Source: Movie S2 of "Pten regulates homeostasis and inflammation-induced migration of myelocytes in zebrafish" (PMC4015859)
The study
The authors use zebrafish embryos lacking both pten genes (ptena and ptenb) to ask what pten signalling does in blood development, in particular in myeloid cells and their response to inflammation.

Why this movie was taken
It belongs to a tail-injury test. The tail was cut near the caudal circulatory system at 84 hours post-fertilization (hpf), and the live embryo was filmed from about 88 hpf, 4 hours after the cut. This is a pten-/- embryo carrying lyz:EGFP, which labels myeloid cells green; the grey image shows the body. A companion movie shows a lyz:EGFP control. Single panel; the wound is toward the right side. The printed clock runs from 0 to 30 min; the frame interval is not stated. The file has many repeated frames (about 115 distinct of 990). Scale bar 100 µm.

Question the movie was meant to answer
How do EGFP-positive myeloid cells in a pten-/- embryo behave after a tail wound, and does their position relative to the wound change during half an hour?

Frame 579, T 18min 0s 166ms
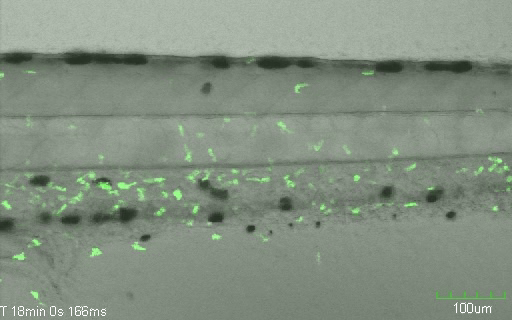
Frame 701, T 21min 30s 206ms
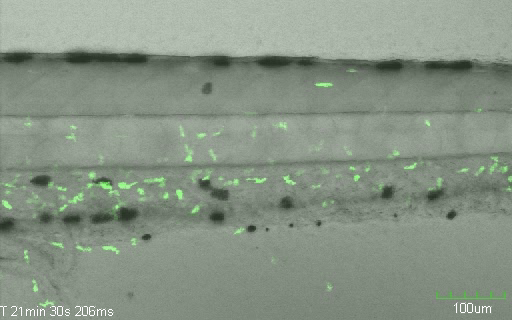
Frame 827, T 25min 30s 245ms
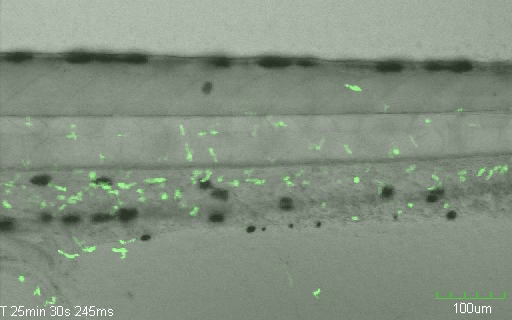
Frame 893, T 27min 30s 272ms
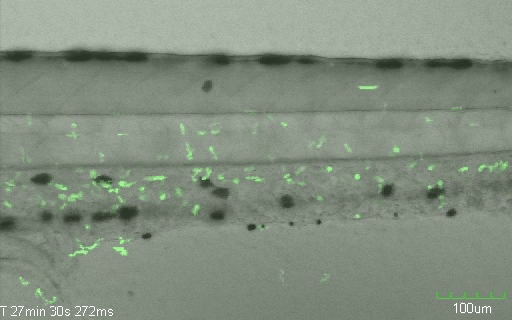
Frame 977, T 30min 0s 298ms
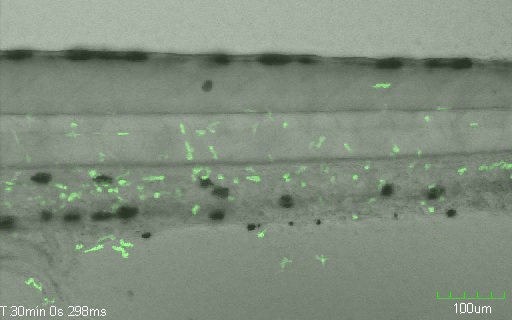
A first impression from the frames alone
A fin-fold cell goes out and back along the fin's proximodistal axis, and a neighbour partly does the same. Frames: after its woundward run ends near 13-14 min, the labelled cell seen near the same fin position moves away from the body from about 16.5 to 24 min (roughly 60 µm) and then comes back by about 50 µm by 30 min. Its position along the tail changes little (about 20 µm). A fainter cell about 50 µm headward also goes outward from about 19.5 to 25.5 min and is back nearer the body at 30 min. The notes report the legs separately and do not join them into one excursion. Known: larval fin folds contain roughly radial collagenous actinotrichia. Inference: two neighbours on near-parallel out-and-back paths suggest contact guidance by fin fibres or patrol of a bounded territory, so movement perpendicular to the wound axis may be imposed by the tissue and say little about wound sensing. Cell identity through the dim intervals is not certain.

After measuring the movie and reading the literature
A fin immune cell wanders out and back
In one wounded pten-mutant zebrafish embryo a single immune cell in the belly-side fin crawled about 70 µm outward and about 55 µm back, a path that ordinary persistent wandering can produce and that does not follow the faint grain visible in the fin.

What could not be tested comes first: there is no fibre label, no z-stack, no uncut fish and one embryo per genotype, so the cause of the movement is open.

The movement itself is real, in one cell. This green myeloid cell in the ventral fin of a wounded pten-/- embryo appears in every half-minute image from 6.5 to 30 min. It ran woundward by about 90 µm, returned 36 µm toward the body and headward between 14 and 16.5 min, crawled 72 µm outward by 24 min and came back 55 µm by 30 min. The first reader missed the earlier return. An automatic linker split the track near 22 min at a faint second patch; the images show this to be a smear present in four stored frames, probably compression residue, while the cell itself moves smoothly on. Two other mutant fin cells made smaller returns of about 20 µm. In the control, one of two fin cells did so, on a looping oblique path; neither made a large excursion.

Guidance by radial fin fibres, or patrol of a territory, is not supported. Averaging the grey images reveals a faint oblique grain that moves with the tissue. Whether it is fibres is inference. The out and back legs lie about 50 degrees off it, and single steps are hardly better aligned than chance (median 39 degrees, chance 45); two earlier legs were within 14 and 27 degrees. So the visible grain does not steer the excursion, but fibres in another plane remain possible. The fin edge is out of frame, so turning at the edge is untested.

Persistent wandering is enough to explain the path. Heading is forgotten in about 3.5 min. Walks built from the cell's own steps give a similar excursion in 49% of runs, 20% near-radial; walks fitted only to the steps before the excursion give 58% and 27%. Against this, in the exact final window, chosen after the fact, the figures are only 4.8% and 0.8%.

The paper counts cells at the wound and plots no tracks. Wild-type neutrophils are already known to make correlated random walks after tail transection and repeated trips between wound and vessels. At 13 µm/min the cell is much faster than the 2-2.6 µm/min reported for macrophages, so it is more likely a neutrophil (inference). What remains is one ordinary example, showing that at least one cell in a movie described as showing little migration is highly motile.

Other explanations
(1) Contact guidance by fin fibres (about 10%). The decisive test, a fibre label with z-stacks, cannot be run here. A substitute came out against it: the averaged grey image has a faint grain moving with the tissue at about 131-140 degrees around A and 152 around B (synthetic gratings recovered within 1 degree). A's outward and inward legs run at 83 and 88 degrees, 54 and 49 off; median step 39 off, 45 by chance. B's outward leg is at about 100 degrees, some 50 off. For guidance: A's 14-16.5 min leg is 14 degrees off and its first run 27 off, so 2 of its 4 moving legs are within 30 degrees. Grain coherence is only 0.3-0.4 and its identity as actinotrichia is inference; other focal planes may differ. (2) Territory patrol (about 7%): not testable in half an hour; A ended 58 µm from its 7-min position. (3) Turning at the fin edge (about 8%): not testable, the edge is out of frame. (4) Shared outward cue or pten-specific loss of wound sensing (about 5%): A turns at 24 min, B about 4 min later; one embryo per genotype allows no comparison. (5) Drift or identity swap for A: made very unlikely.

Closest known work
Nearest: PMC3413999 (passages read): neutrophils after zebrafish tail transection walk as a correlated random walk at short times, and movement away from the wound is best described as zero-drift diffusion. Same kind of motion; what is left as new is one pten-/- example in the ventral fin with a radial out-and-back path. PMC3401556 (passages read): neutrophils often go between wound and vasculature several times; different route. PMC12880755 (passages read): branched neutrophils moving from the caudal blood tissue to a ventral-fin-border wound, fast with low accuracy in weak gradients. PMC10655814 (passages read): activated PI3K delta mutants have normal neutrophil path speed and meandering. PMC5805328 (passages read): fin mesenchyme, not leukocytes, migrates on actinotrichia. PMC11409509 (passages read): radial actinotrichia in larval tail fins. PMC6413720 (passages read): macrophages averaging about 156 and 114 µm/h (2.6 and 1.9 µm/min). PMC1877083 (passages read): lysC reporter. PMC5743786 (pten mutant fin regeneration; not opened, seen).

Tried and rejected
Thresholded detection lost B before 27.5 min; a lower-threshold local tracker and by-eye frames replaced it. The automatic linker gave 4 mutant track pieces of at least 5 min, two of them halves of A, and did not recover B's late track, so it cannot give a clean cell count. A pixel-noise estimate returned zero because the codec freezes unchanged blocks; no signal-to-noise is quoted. Water above the fish failed as a texture control because body-edge shading dominates. The early walk test was partly circular, so a held-out fit was added. The unfavourable post-hoc window result (4.8%, 0.8%) is kept in the report.

